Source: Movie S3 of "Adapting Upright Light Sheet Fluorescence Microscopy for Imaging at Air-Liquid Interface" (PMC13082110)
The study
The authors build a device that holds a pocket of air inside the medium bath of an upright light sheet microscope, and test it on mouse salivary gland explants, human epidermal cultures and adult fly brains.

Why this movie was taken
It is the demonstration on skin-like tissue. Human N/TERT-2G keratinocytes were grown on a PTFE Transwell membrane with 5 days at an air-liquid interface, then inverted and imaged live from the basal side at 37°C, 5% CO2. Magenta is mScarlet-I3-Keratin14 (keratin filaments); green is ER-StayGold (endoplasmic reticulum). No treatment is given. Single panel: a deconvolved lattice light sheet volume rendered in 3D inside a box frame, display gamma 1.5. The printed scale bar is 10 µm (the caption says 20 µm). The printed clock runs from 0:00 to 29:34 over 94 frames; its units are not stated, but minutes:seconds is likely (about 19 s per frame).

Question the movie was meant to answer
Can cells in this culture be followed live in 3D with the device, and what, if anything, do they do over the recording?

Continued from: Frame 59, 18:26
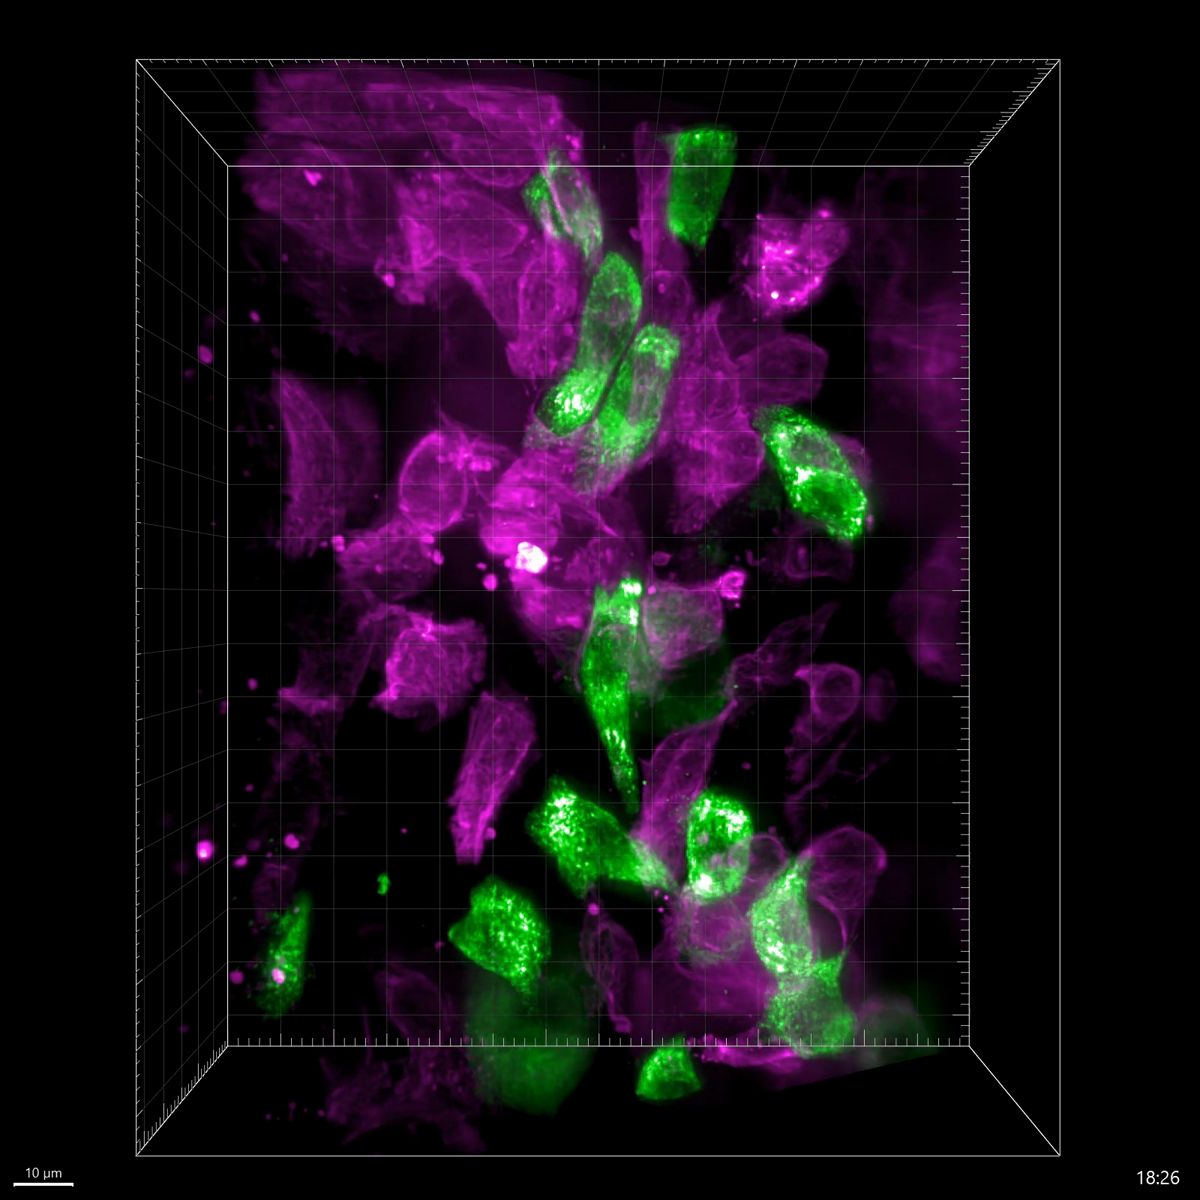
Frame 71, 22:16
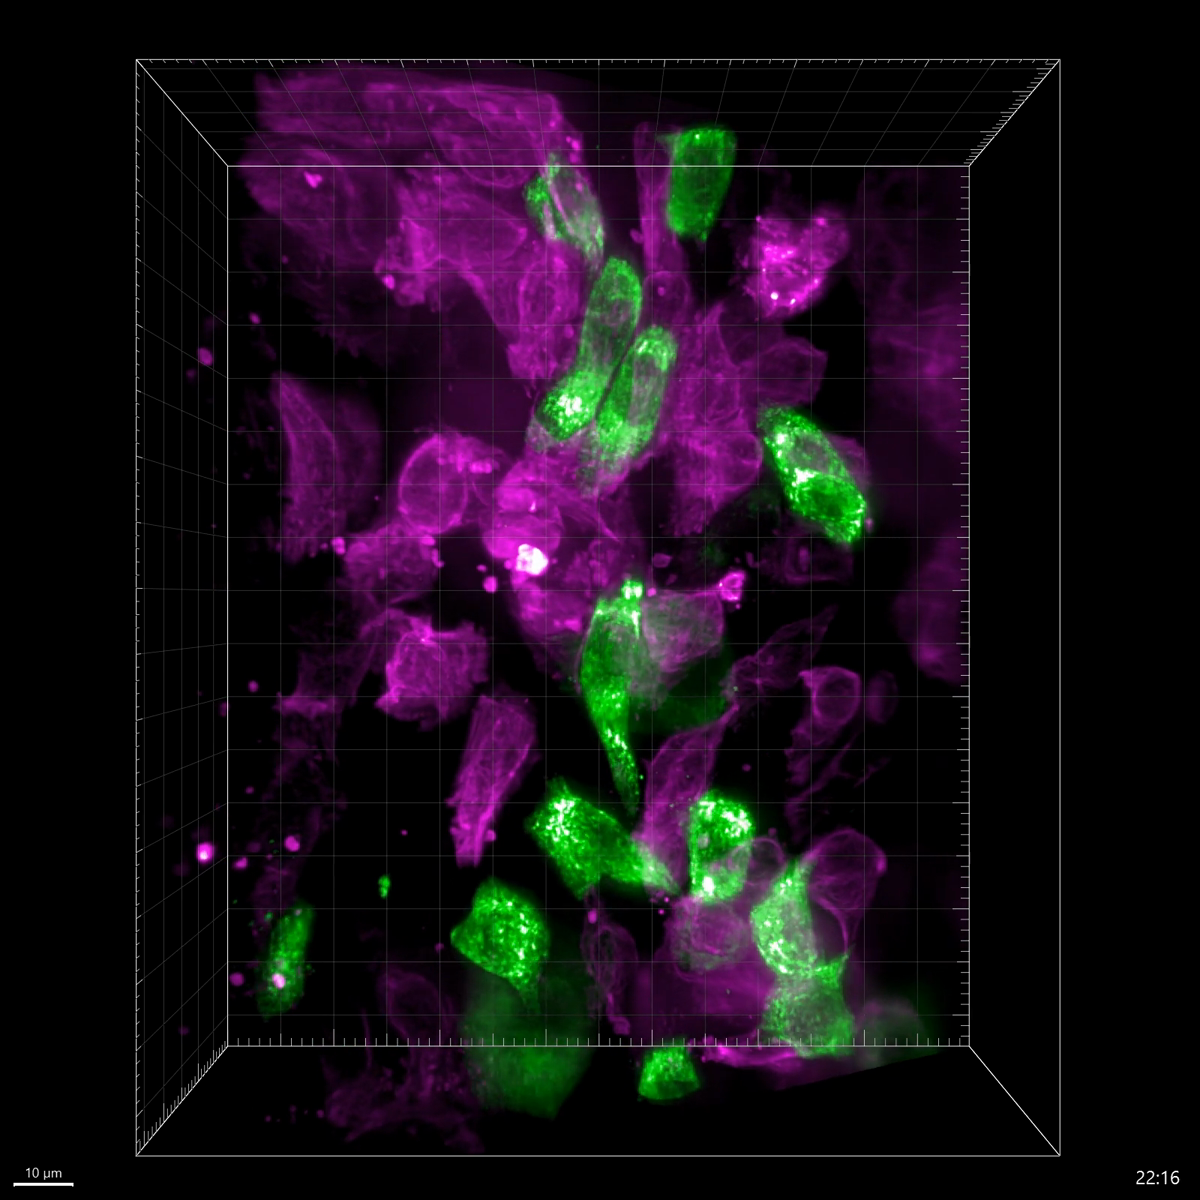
The edge keratinocyte keeps shortening, which makes a real retraction more likely. Its far end draws in by roughly another 2 µm, and its long, slanted body becomes more compact, while its keratin-rich body moves only slightly more than the neighbouring particle. Actomyosin contraction, or loss of adhesion at that end, would produce this asymmetric shortening; rotation remains possible. The uppermost ER-labelled cell's inner end retracts by about 1 µm over the same period.

A different change appears in the pair of long ER-labelled keratinocytes lying side by side beyond the tapered cell's blunt end: one cell's pointed foot rounds into a blunt lobe. It could be spreading, or losing the attachment that kept the foot drawn out.

The tapered cell's blunt end narrows again, mostly in the first two minutes: the corner opposite the ER knob slopes back by about 1 µm and leaves ER converging on the knob, which stays put. After the earlier partial refilling, this looks like an edge that fluctuates around a stable attachment. Tail ER breaks into smaller clusters spread along the axis. The tip stays put although a gap now separates it from its keratin neighbour, so what holds it is not visible.

Most keratin 14 networks hold their layout, and no labelled cell visibly divides or dies.

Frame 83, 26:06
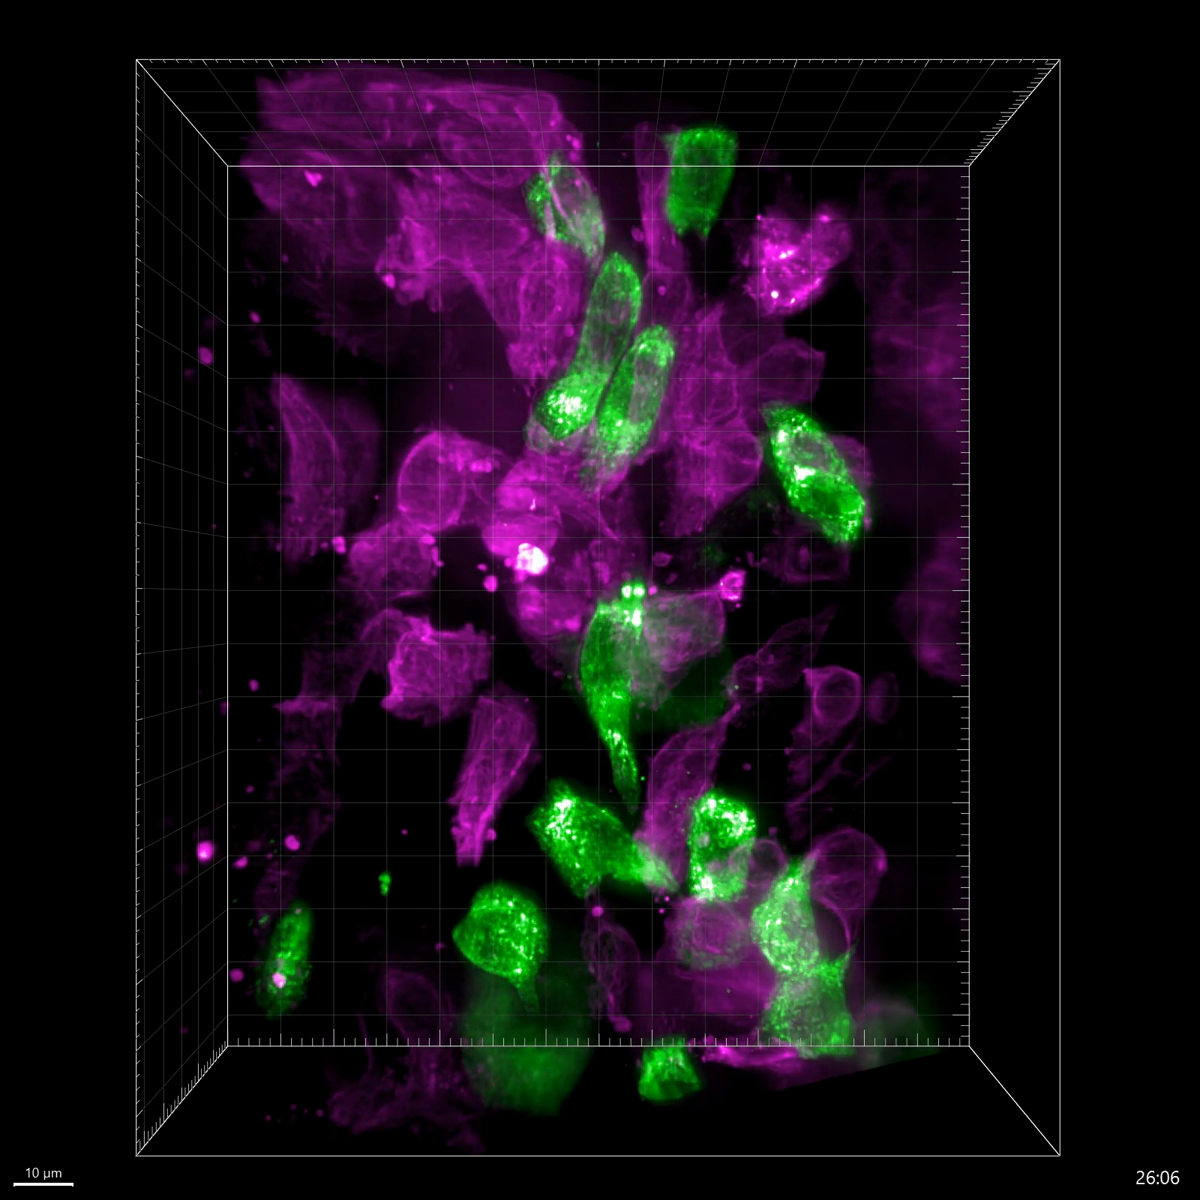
The ER-labelled keratinocyte on the tissue side nearest the shortening edge cell is rounding up. Its pointed upper corner draws in and its angular outline becomes a smoother dome over nearly four minutes, while its narrow extension on the far side stays put. The arm it once pointed toward the edge cell has already withdrawn by nearly 3 µm, so this continues a slow rounding. Local loss of adhesion or cortical contraction would explain it. Rounding also precedes mitosis, but part of the cell remains drawn out and no chromosomes are labelled, so that is only a possibility.

The edge keratinocyte has largely stopped shortening, and its keratin-rich body holds position, so its retraction now looks like a limited episode rather than steady detachment. In the long ER-labelled pair, the blunted foot broadens further while both cells keep their places.

In the rounded cell beyond the tapered cell's tail, the dense ER at the tail-distal pole breaks into smaller clumps without much net loss. Tail ER in the tapered cell also regroups, without tip movement, and its knob persists as two close bright lobes. Most keratin 14 networks hold their layout, with no visible division or clear death.

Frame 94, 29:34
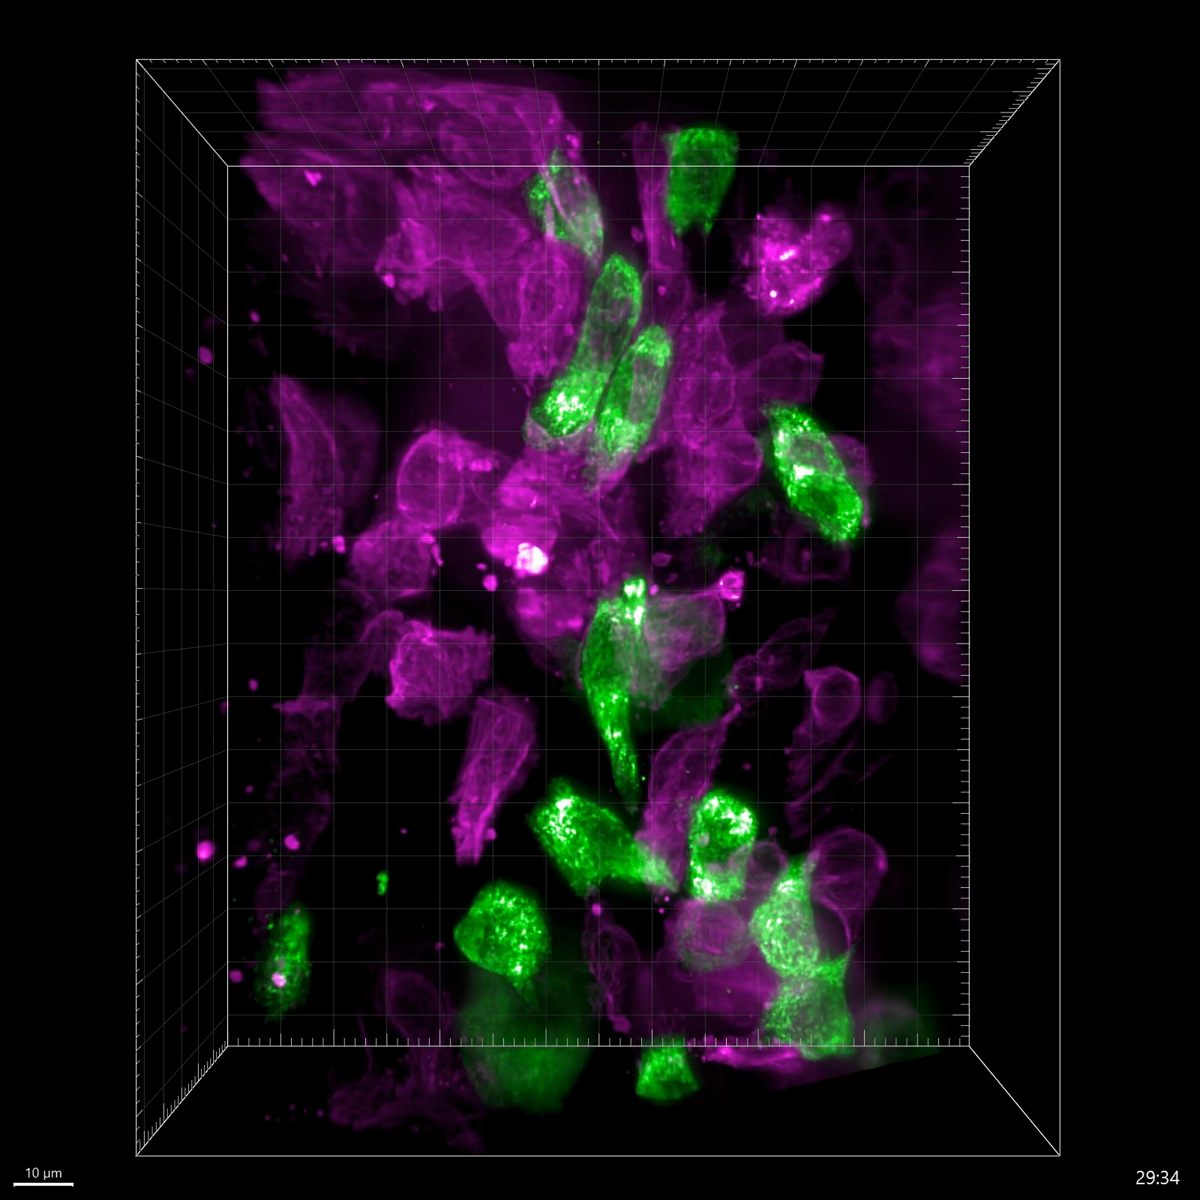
The tapered keratinocyte keeps its narrowed blunt end. The ER knob still has two lobes, now drawn out and joined to a bright strand running into the body, while the opposite shoulder holds its position. ER drawn into the narrow neck along microtubules would fit, although ER clustering alone could produce this. The tail's ER keeps dimming near the tip and gathers nearer the body, and the tip stays in place, so the cell still looks held.

The dome-shaped keratinocyte beside the edge cell stays rounded and keeps its narrow extension. Its rounding therefore persists rather than reversing, but one still-extended side and a single dim oval give no sign of mitosis. The edge keratinocyte and its keratin-rich body hold position. The blunted foot in the long ER-labelled pair remains broad.

Over nearly 30 minutes, ER moves within cells that keep their neighbourhoods and most keratin 14 networks keep their layout, while several free ends withdraw by about 3–5 µm. No labelled cell clearly migrates, divides or dies. The changing cells look alive; without controls, the movie cannot show what air exposure contributes.

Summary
Keratinocytes hold an epidermal sheet together with keratin 14 filaments anchored at adhesions, while motors and cytoplasmic flow keep rearranging their ER. Over 29:34 (probably minutes:seconds, one volume every 23 s), ER moved within minutes and several free cell ends slowly withdrew, while cells kept their places.
- Rounded cell: ER surrounded one dim oval, probably the nucleus, throughout; ER thinned over the flank facing the tapered cell and condensed at the far pole by 14:35.
- Tapered cell: bright ER moved to one corner of its blunt end from about 5:00, formed a knob by 10:45 and clearly showed two lobes by 22:16. Its tail tip stayed in place, although a gap of about 2 µm opened beside the tail by 14:35.
- Edge cell: its keratin-rich body shifted inward by about 2 µm by 14:35, then partly returned. Its far end drew in from about 5:00 until 22:16.
- Other cells: the uppermost ER-labelled cell and an elongated keratin-labelled cell left of centre shortened gradually. The arm of an ER-labelled cell near the edge cell withdrew. One of a pair of long ER-labelled cells turned a pointed foot into a blunt lobe from about 20:00.

Contraction or local loss of adhesion could explain the withdrawals, although tilting could contribute. No labelled cell clearly migrated, divided or died.

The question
Partly. Individual cells and their ER can be followed throughout: the same cells are recognisable at 0:00, 6:55, 14:35, 22:16 and 29:34 despite 1–2 µm of shared drift. They remodel ER (tapered cell, 5:00 to 29:34), shorten (edge cell, 5:00 to 22:16) and round or blunt their ends, but largely stay in place. Active remodelling supports viability in those cells, not in every cell. A single rendered view leaves depth changes uncertain, and half an hour is short for division or stratification. Without a submerged control, the movie cannot show that air contact was maintained or affected behaviour.

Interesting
1. Several cells withdraw free ends slowly. The uppermost ER-labelled cell and the edge cell each lose about 5 µm, the keratin-labelled cell about 4 µm and one ER-labelled arm about 3 µm. Ordinary contractility, recovery from inversion or light stress could explain this. I am fairly confident of the shape changes, not their cause; the edge cell lies at the limit of the imaged volume. Measure 3D volumes at lower light doses, with and without myosin inhibition.

2. ER collects at a held-in-place cell's blunt end. The tapered cell's knob could be a contracting adhesion site or a local ER cluster. I am confident that it persists, but unsure of the mechanism. Add membrane, actin and adhesion markers, then depolymerise microtubules.

3. A pointed foot becomes a broad lobe. In the long ER-labelled pair, one cell's foot blunts late in the recording, and the companion ER movie (Movie S4), which appears to show the same pair, has the same change and the lobe persisting to about 45:00. Spreading or release of an attachment could cause it. I am confident of the shape change. Add membrane and integrin markers. By contrast, keratin puncta near the upper flank mostly fade in step with keratin signal elsewhere, by about 20%, which bleaching would explain.

